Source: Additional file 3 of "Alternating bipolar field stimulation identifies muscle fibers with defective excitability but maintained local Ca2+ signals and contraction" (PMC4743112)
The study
The authors isolate single adult muscle fibers enzymatically from the flexor digitorum brevis (a foot muscle) of wild-type mice, culture them on laminin-coated dishes, and study their responses to electric field pulses whose polarity is reversed from one pulse to the next.

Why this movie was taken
It compares calcium signals in two groups of fibers, which the authors call UNI and ALT (left and right panels, one fiber each). Fibers are loaded with the calcium indicator rhod-2 (shown in green, brighter when cytosolic calcium rises). Two parallel platinum wires about 5 mm apart, not marked in the frames, deliver two brief pulses of opposite polarity 400 ms apart (1 ms, 15 V/cm; the related figure legend says 0.5 ms). The first pulse typically comes about 100 ms after the scan starts. High-speed confocal imaging, ×10 objective, 16.7 ms per frame, about 2 s in total at room temperature; clock printed in seconds. Scale bars 100 µm.

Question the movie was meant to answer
How does calcium change in each fiber, where and when, in response to the two pulses?

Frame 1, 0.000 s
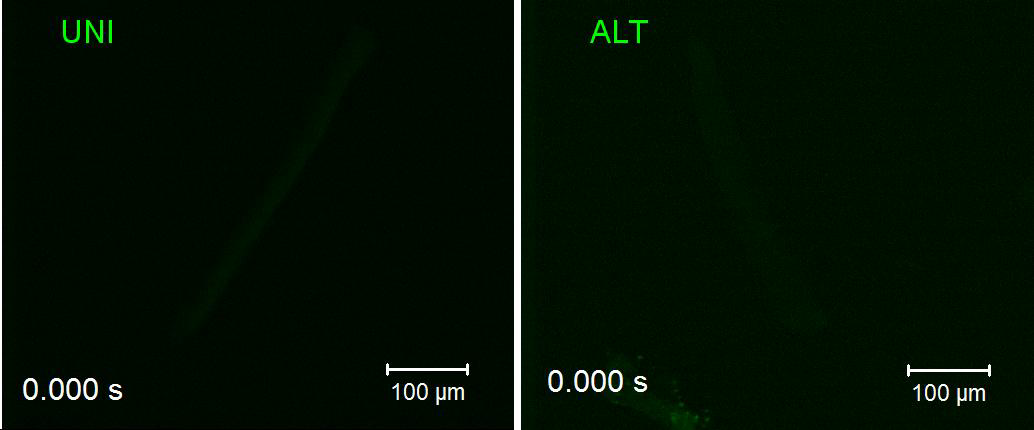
Both fibers are at rest, holding cytosolic calcium low while the sarcoplasmic reticulum keeps its store loaded through SERCA pumps. Rhod-2 is accordingly faint and nearly even along each cell, with no bright end or patch, at a time before the first pulse is expected. Each fiber is a single multinucleate cell roughly 400 µm long, with both ends apparently in view, so a response can be placed along its whole length.

In a healthy fiber, a field pulse depolarizes the membrane at the end facing the cathode and hyperpolarizes the opposite end. If sodium channels reach threshold, an action potential travels along the sarcolemma and into the T-tubules. There Cav1.1 voltage sensors open RyR1, and calcium released from the reticulum drives contraction. Conduction should cover this length in well under one 16.7 ms frame, so a propagated response should look almost simultaneous everywhere. Depolarization without propagation could instead release calcium only near the cathodal end, and reversing polarity would move that site.

The paired pulses therefore test excitability as well as release. Resting brightness cannot yet separate the two groups, since it also depends on dye loading. The speckled object beside the ALT fiber is probably another, perhaps damaged, cell.

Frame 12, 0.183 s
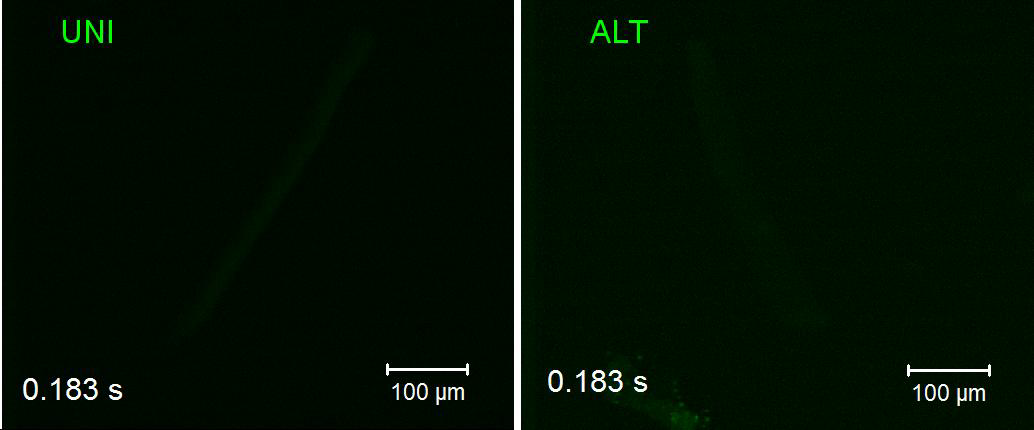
Both fibers stay at rest through 0.183 s. Rhod-2 stays faint and even along each cell, varying no more than the flicker between neighbouring frames, and neither fiber shortens. RyR1 channels therefore appear to stay largely closed, with no spontaneous waves or leaky end, which gives a stable baseline for both cells.

The first pulse was nominally due near 0.1 s, yet neither fiber shows a global rise or a local one at an end. A brief transient is unlikely to have been missed, because rhod-2 binds calcium tightly and its signal usually takes many tens of milliseconds to decay. Most simply, the pulse has not yet arrived, since its timing is only approximate and both fibers are silent together. Failure of both cells to reach threshold is possible but less likely. If the pulse is only late, the first response should come soon, with the second pulse 400 ms after the first.

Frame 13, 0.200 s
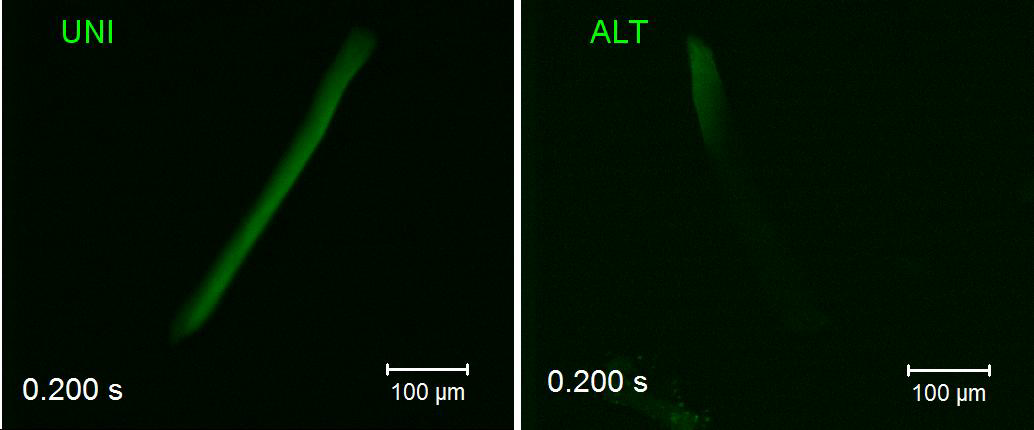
The first pulse has evidently arrived, and the two fibers answer differently. The UNI fiber releases calcium along its whole length within one 16.7 ms frame, as rhod-2 rises strongly from end to end. This fits a propagated action potential opening RyR1 throughout the cell; a calcium wave would be far too slow.

The ALT fiber releases calcium only at the end farther from the speckled cell, where rhod-2 brightens over roughly the last third and fades toward the still-dim middle. That end probably faces the cathode. A 15 V/cm field across such a long cell could depolarize it by hundreds of millivolts, enough to activate Cav1.1 directly without a regenerating spike. The graded edge fits passive depolarization, and probably means sodium-channel excitation failed to spread.

Line-by-line scanning could mimic a partial response, so the next frame should show whether the far end stays silent. The second pulse is now due near 0.6 s.

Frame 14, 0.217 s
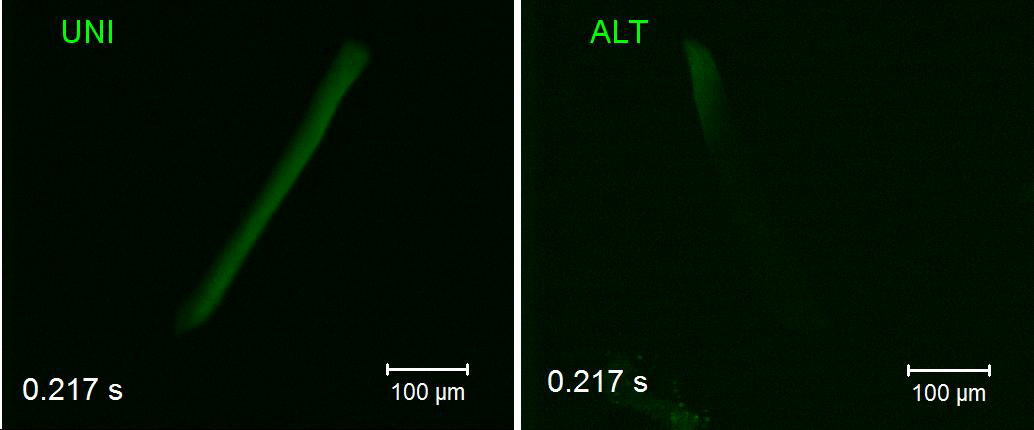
Both fibers have passed peak calcium, and force is now following release. In the UNI fiber, RyR1 release has largely ended after the brief depolarization, while parvalbumin and SERCA probably clear calcium. Rhod-2 dims along the whole cell, least near the squared-off end, but is still about eight times its resting level. Both ends draw inward, the squared-off end by more than the tapered one, and the resting bend about a third of the way along flattens, shortening the cell by roughly 7%. This is the start of a twitch: calcium bound to troponin C lets crossbridges cycle, so shortening lags the calcium peak. Movement through the focal plane may add to the dimming.

The ALT fiber's far end stays near rest a full frame later, so its partial response was not a line-scan effect. Calcium is declining at the same active end without a front advancing, which favors locally driven release over a propagating action potential or calcium wave. That end shifts slightly inward, probably from weak local contraction.

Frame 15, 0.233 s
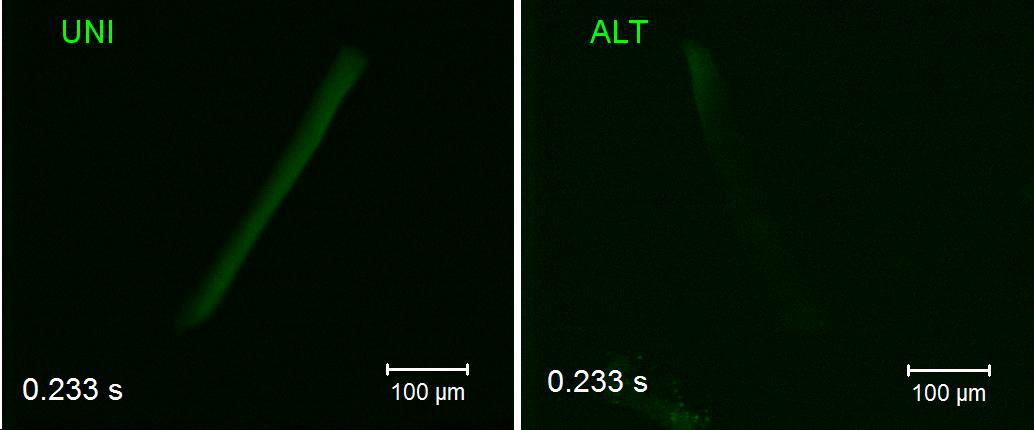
Calcium clearance now dominates in both fibers, with no sign of further release. In the UNI fiber, rhod-2 dims along the whole length together and stays above rest, as expected if every segment released calcium at nearly the same time and clears it locally. Fast buffering by parvalbumin and troponin C, followed by slower SERCA pumping, probably sets this decay, though rhod-2's own calcium unbinding can blur it. The fiber still shortens by another 2% or so, mostly as the squared-off end draws inward, for a total of about 8–10%. Crossbridges are therefore still pulling while calcium falls, since troponin activation and force outlast the free-calcium peak.

In the ALT fiber, the active end dims to about half its peak without the middle or far end lighting up. Released calcium is apparently bound or pumped back before it can diffuse far or trigger neighbouring RyR1 channels, so the response stays where the membrane was probably depolarized. A companion brightfield recording of the same fiber shows that end drawing in by about another 3 µm, to 7 µm in total, so weak local force is still building there too.

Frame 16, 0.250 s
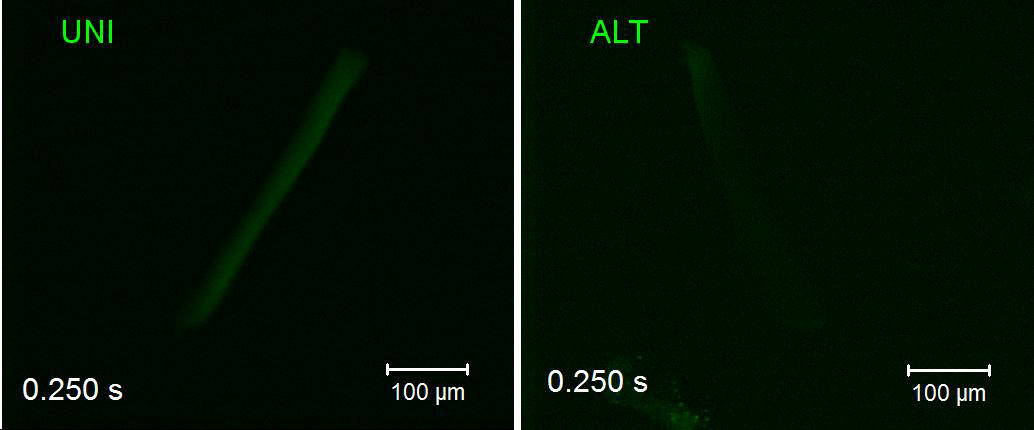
Calcium keeps falling in the UNI fiber while its shortening stalls, so the twitch is probably near its mechanical peak. Rhod-2 dims by a similar proportion along the whole cell but remains about four times its resting level, with no segment lagging. Uptake and buffering therefore seem evenly distributed, in keeping with a sarcoplasmic reticulum that surrounds the myofibrils throughout the fiber. Both ends hold their positions to within the blur of the image. Attached crossbridges are probably still balancing the elastic recoil of the cell and its laminin attachments, and relengthening should follow as troponin C loses calcium.

The ALT fiber's active end is still about three times its resting brightness but is dimming quickly, and the middle and far end remain silent. Most of its local release has been cleared without recruiting the rest of the cell. Neither fiber shows new release, as expected between pulses. The reversed pulse near 0.6 s should test whether the ALT response switches ends.

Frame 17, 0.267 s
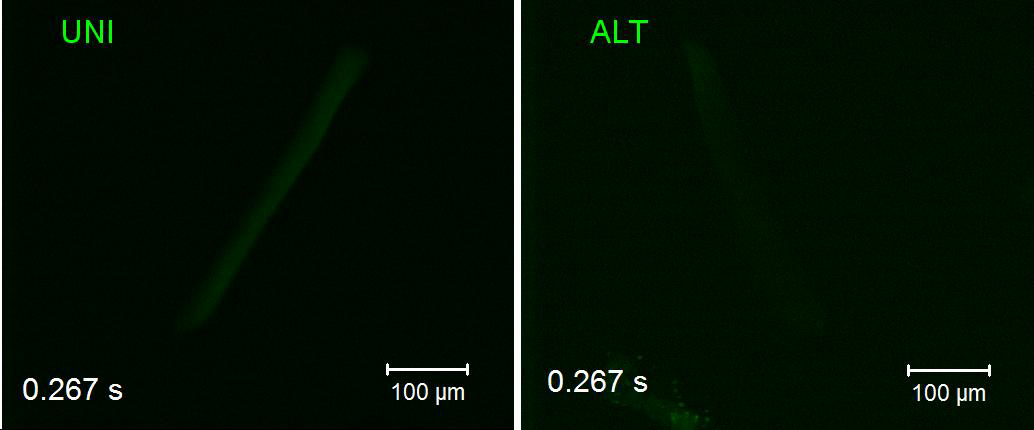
The UNI fiber turns from contraction to relaxation. Both ends begin to move outward, returning a little over 1% of cell length, and the bend that the cell has at rest, about a third of the way along, starts to return after being flattened during the twitch. Rhod-2 has fallen to about three times its resting level in near-equal proportion all along the cell, so SERCA and parvalbumin appear to be lowering calcium in every segment alike. As troponin C gives up calcium, crossbridges probably detach faster than they re-form, and elastic recoil restores both the length and the resting shape.

The ALT fiber continues to clear its local release. Its active end has dropped to about twice its resting level, and the middle and far end have not responded. Both cells should therefore be able to recover well before the reversed pulse.

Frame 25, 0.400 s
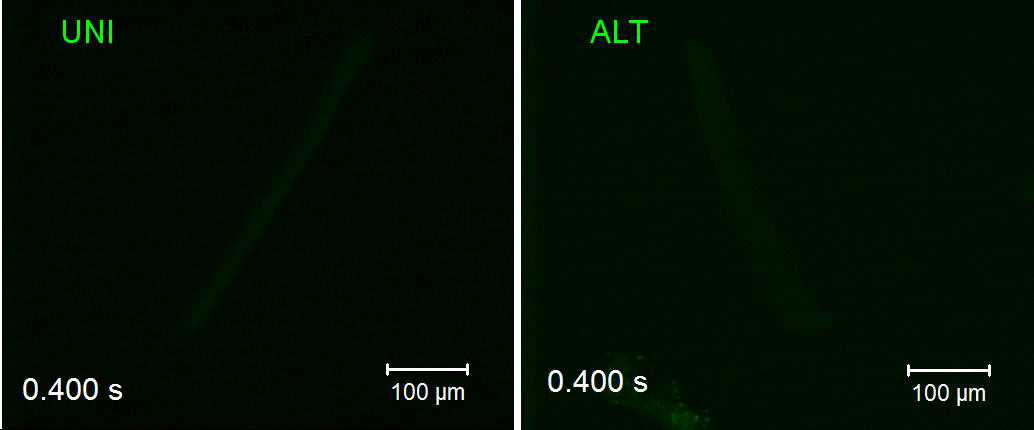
The UNI fiber relaxes over this interval. Rhod-2 falls evenly along its length, mostly in the first 50 ms or so and then more slowly, until it is about 20–30% above its resting level. Both ends move back outward and the resting bend returns, so the cell regains nearly all of the 8–10% it had shortened. As SERCA returns calcium to the reticulum, troponin C unloads and crossbridges detach. With no load pulling on the cell, elastic recoil, probably from titin and the laminin attachments, must restore its length. The slow tail may reflect SERCA gradually retrieving calcium held by parvalbumin, or calcium taken up by mitochondria, where rhod-2 can also accumulate.

The ALT fiber is nearly quiet again. Its formerly active end keeps a small excess, roughly 40% over its own resting level, while the middle and far end are unchanged and no delayed release appears, so its response to the first pulse remained local. Neither fiber fires spontaneously, leaving both close to rest before the reversed pulse.

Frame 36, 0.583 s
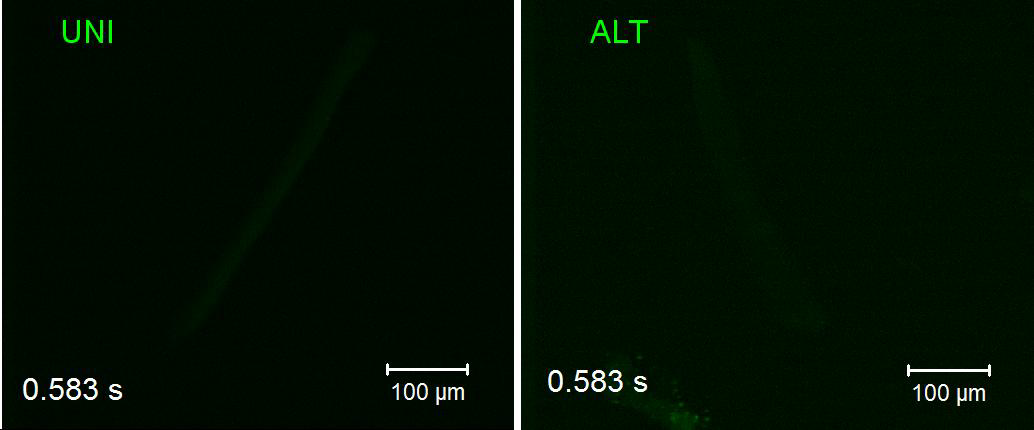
Both fibers are mechanically at rest, with no new calcium release between the pulses. In the UNI fiber, the ends hold their positions and rhod-2 declines only slightly, evenly along the cell, remaining about 15–20% above its level before the first pulse. Contraction is therefore over although recovery of calcium is not quite complete. SERCA has probably returned most of the released calcium to the reticulum, while some may still be leaving parvalbumin or sit in mitochondria, where rhod-2 can also report it.

The ALT fiber shows the same small residue only in the part that responded, about 25% at that end, whereas the middle and the far end are exactly at their starting level. The leftover thus follows release and is not a drift of the recording. No late wave spreads into the silent part, which further supports release tied to the pulse rather than a self-propagating calcium signal.

Since the first response appeared between 0.183 and 0.200 s, the reversed pulse should act at about 0.6 s. Sodium channels and RyR1 should have recovered by then, so if the ALT fiber again responds only in part, lingering refractoriness would be an unlikely reason.

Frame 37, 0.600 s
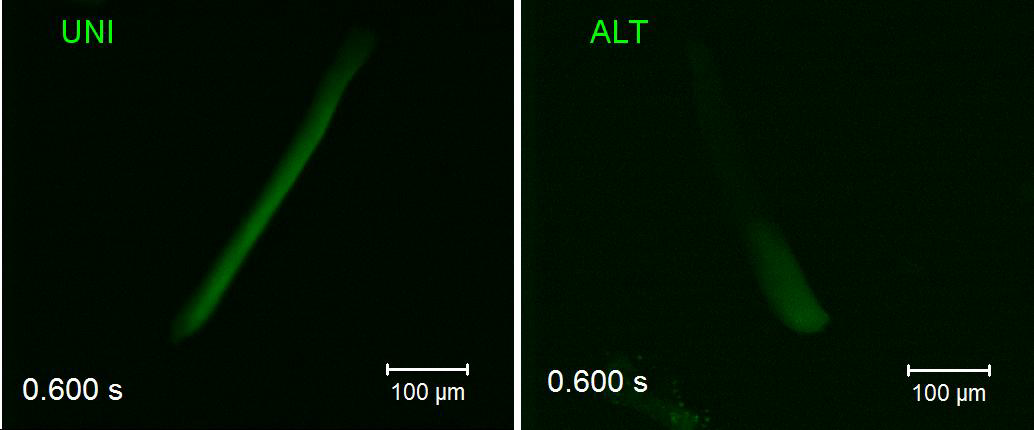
The reversed pulse has arrived, and the ALT fiber now releases calcium at its opposite end. Rhod-2 rises over about the last third nearest the speckled cell and fades toward the middle, while the end that answered the first pulse stays faint. This is the switch expected if each pulse directly depolarizes only the cathode-facing end, activating Cav1.1 and RyR1 there without a spreading action potential. Both ends are therefore competent to release calcium, so a damaged or store-depleted end cannot explain the earlier silence. The failure more likely lies in sodium-channel excitation or its conduction, though its cause is not visible here. Scan timing could make one frame look one-sided, so the next should confirm that the other end stays quiet.

The UNI fiber again releases calcium along its whole length, but the rise is incomplete toward its squared-off end: about fivefold over rest there, against roughly tenfold over the other half. The frame probably caught that end while release was still rising, because the pulse fell close to the start of the scan, because that end was excited a few milliseconds later, or both; these cannot be separated at 16.7 ms. The response still spreads under either polarity, as a propagated action potential should, and the ends have barely moved, since force lags release. The labels probably mean uniform and alternate.

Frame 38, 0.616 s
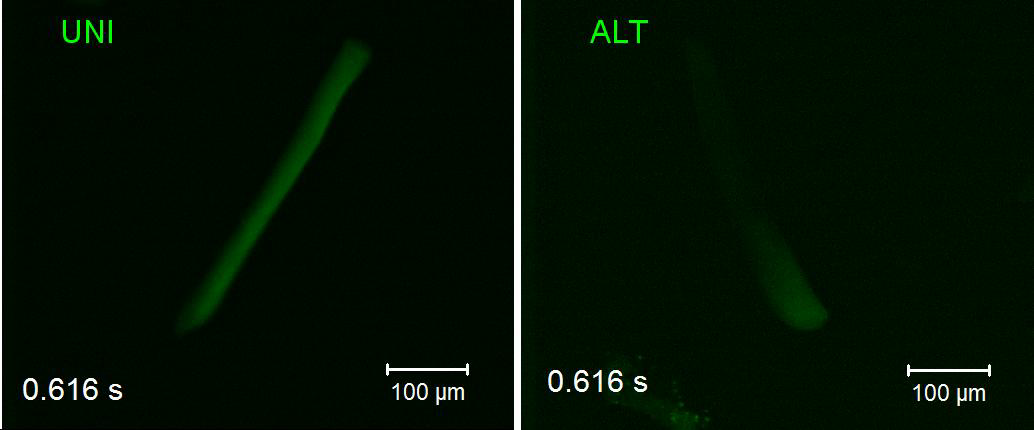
The UNI fiber completes its second release and begins another twitch. Near the squared-off end, which had only begun to rise a frame ago, rhod-2 brightens further to about eight times rest, while the middle and the other half, already at peak, dim. The whole cell is now at a similar level, so every segment released calcium again within about one frame of the others. Both ends draw inward by about 6–7% of cell length in total and the resting bend flattens, much as after the first pulse. Sodium channels, the reticulum's calcium store and the crossbridges had therefore recovered enough within 400 ms to repeat the response under reversed polarity.

In the ALT fiber, the end that answered the first pulse remains faint a full frame later, so the switch of ends was not a scan-timing effect. Calcium declines at the newly active end without a front moving toward the middle, again favoring release set by local depolarization over a propagating action potential or a calcium wave. That end shifts inward by only about 6 µm, probably because few sarcomeres are activated and the silent remainder of the cell adds no pull.

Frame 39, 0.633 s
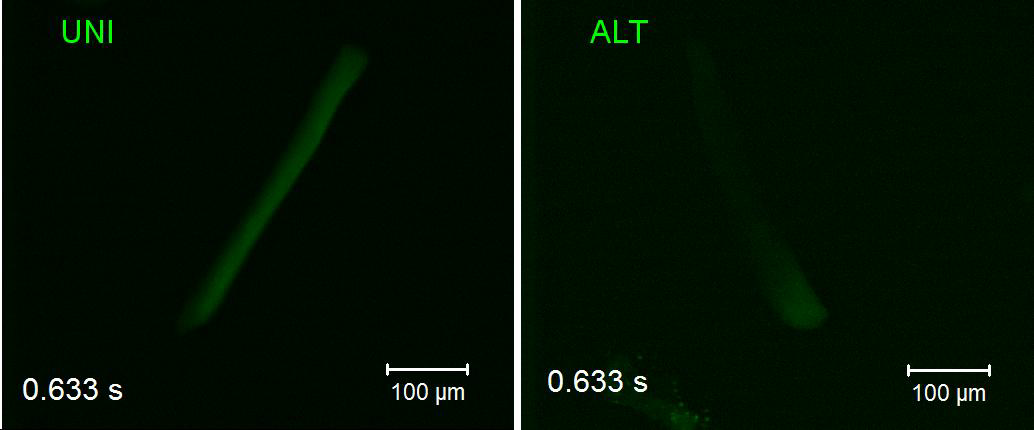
Calcium clearance now dominates in both fibers, repeating the course of the first response. In the UNI fiber, rhod-2 dims along the whole length together but stays about six times its resting level, so buffering and SERCA uptake again appear evenly distributed after the pulse is reversed. The squared-off end draws inward by perhaps another 1–2% of cell length, while the opposite end moves much less. Crossbridges are therefore still shortening the cell as calcium falls. The resting bend toward the moving end flattens further, as expected if tension pulls a slack, bowed cell straighter between its attachments.

In the ALT fiber, the newly active end dims in place, and the middle and opposite end stay near rest. Local buffering and uptake are probably outpacing diffusion, with no sign that the released calcium recruits RyR1 farther along.

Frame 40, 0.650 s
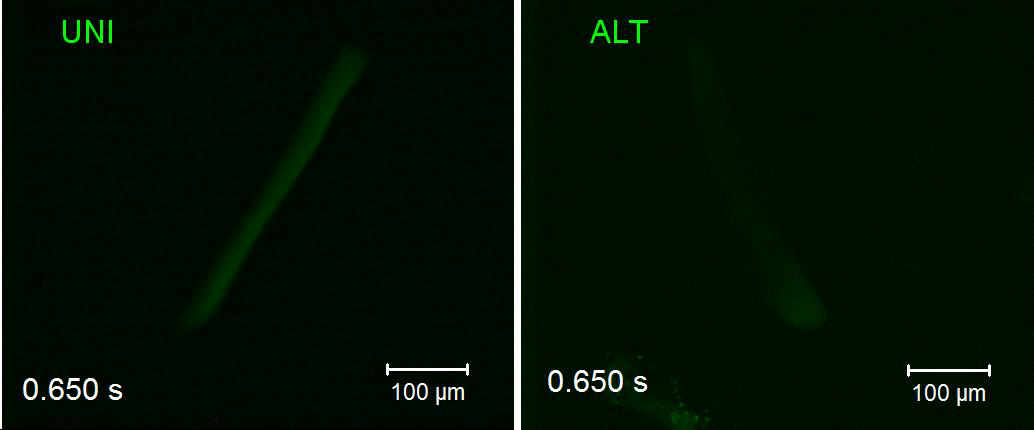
The UNI fiber continues to clear calcium while its shortening stalls at about 8–10% of cell length, so the second twitch is probably near its mechanical peak, at about the same delay after release as the first. Rhod-2 dims by a similar proportion all along the cell but stays about four times its resting level, so reversing the pulse has not left any segment slower to buffer or pump calcium. Both ends hold their positions and the resting bend stays flattened, probably because the remaining crossbridge force still balances elastic recoil and the laminin attachments.

The ALT fiber's second local release is also running down where it began. The responding end is still nearly five times its resting level at its tip and about twice that level farther in, and the opposite end remains silent. Calcium is therefore being bound or pumped back without recruiting RyR1 farther along, mirroring the first response from the other end.

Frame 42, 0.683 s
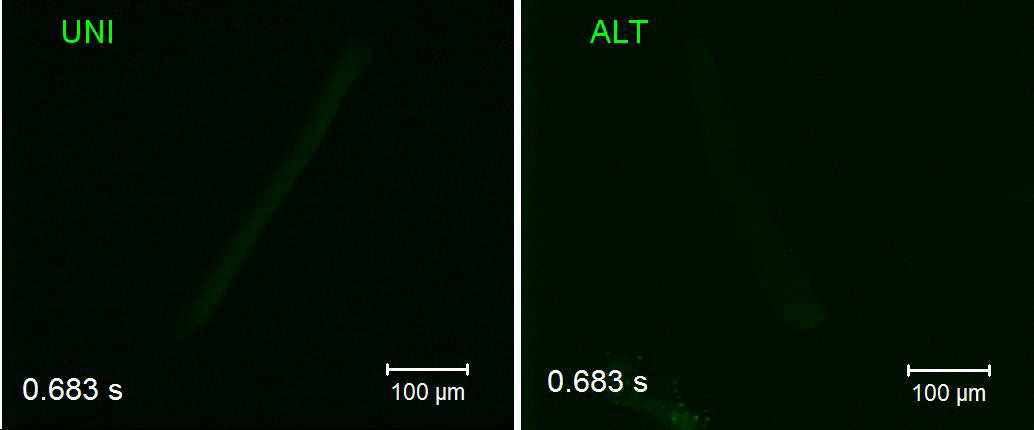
The UNI fiber has begun to relax from its second twitch. Both ends move back outward, slightly at first and then further, so the cell regains about 4% of its length, nearly half of what it had lost. Relengthening begins roughly 65–80 ms after release, while rhod-2 is still dimming evenly, now to about twice its resting level. SERCA and parvalbumin are probably drawing calcium off troponin C, so crossbridges detach faster than they re-form and elastic recoil takes over. The resting bend starts to return as the ends move apart, the reverse of its flattening during contraction.

The ALT fiber has cleared most of its second local release. The responding end is down to about twice its resting level, and the opposite end has stayed silent throughout. Calcium falls by half in about 30 ms at the first responding end and 40 ms at this one, close to the UNI fiber's 35–45 ms, which suggests comparable uptake and buffering and leaves failed spread of excitation as the likelier difference. This end, however, is still drawn in almost fully while the UNI fiber already lengthens, so the local contraction is slower to relax.

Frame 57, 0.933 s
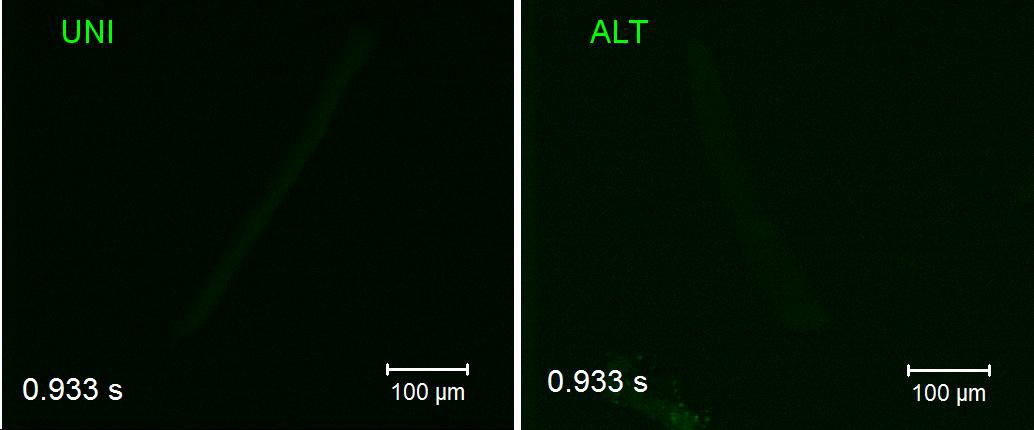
The UNI fiber completes its second relaxation. The ends move outward through the remaining 4–5% of cell length, most of it in the next 50 ms, then hold still at their resting positions, and the resting bend returns as crossbridges stop pulling the cell straight. Rhod-2 falls evenly along the cell, mostly over the first 50–80 ms, then creeps down to about 20–30% above its level before the first pulse. As after that pulse, fast calcium removal gives way to a slow tail, probably from parvalbumin unloading into SERCA or from calcium held in mitochondria, where rhod-2 can accumulate.

The ALT fiber loses most of the excess at its second responding end early in the interval and keeps a similar small residue there, with no delayed spread into the middle or opposite end. That end moves back outward slowly and is nearly back to its resting position only by about 0.9 s, although its calcium cleared about as fast as the UNI fiber's. The silent, attached remainder of the cell may damp its recoil. Neither fiber shows spontaneous release. The difference therefore lies mainly in how much of the cell each pulse activates, which still points to excitation that fails to spread in the ALT fiber.

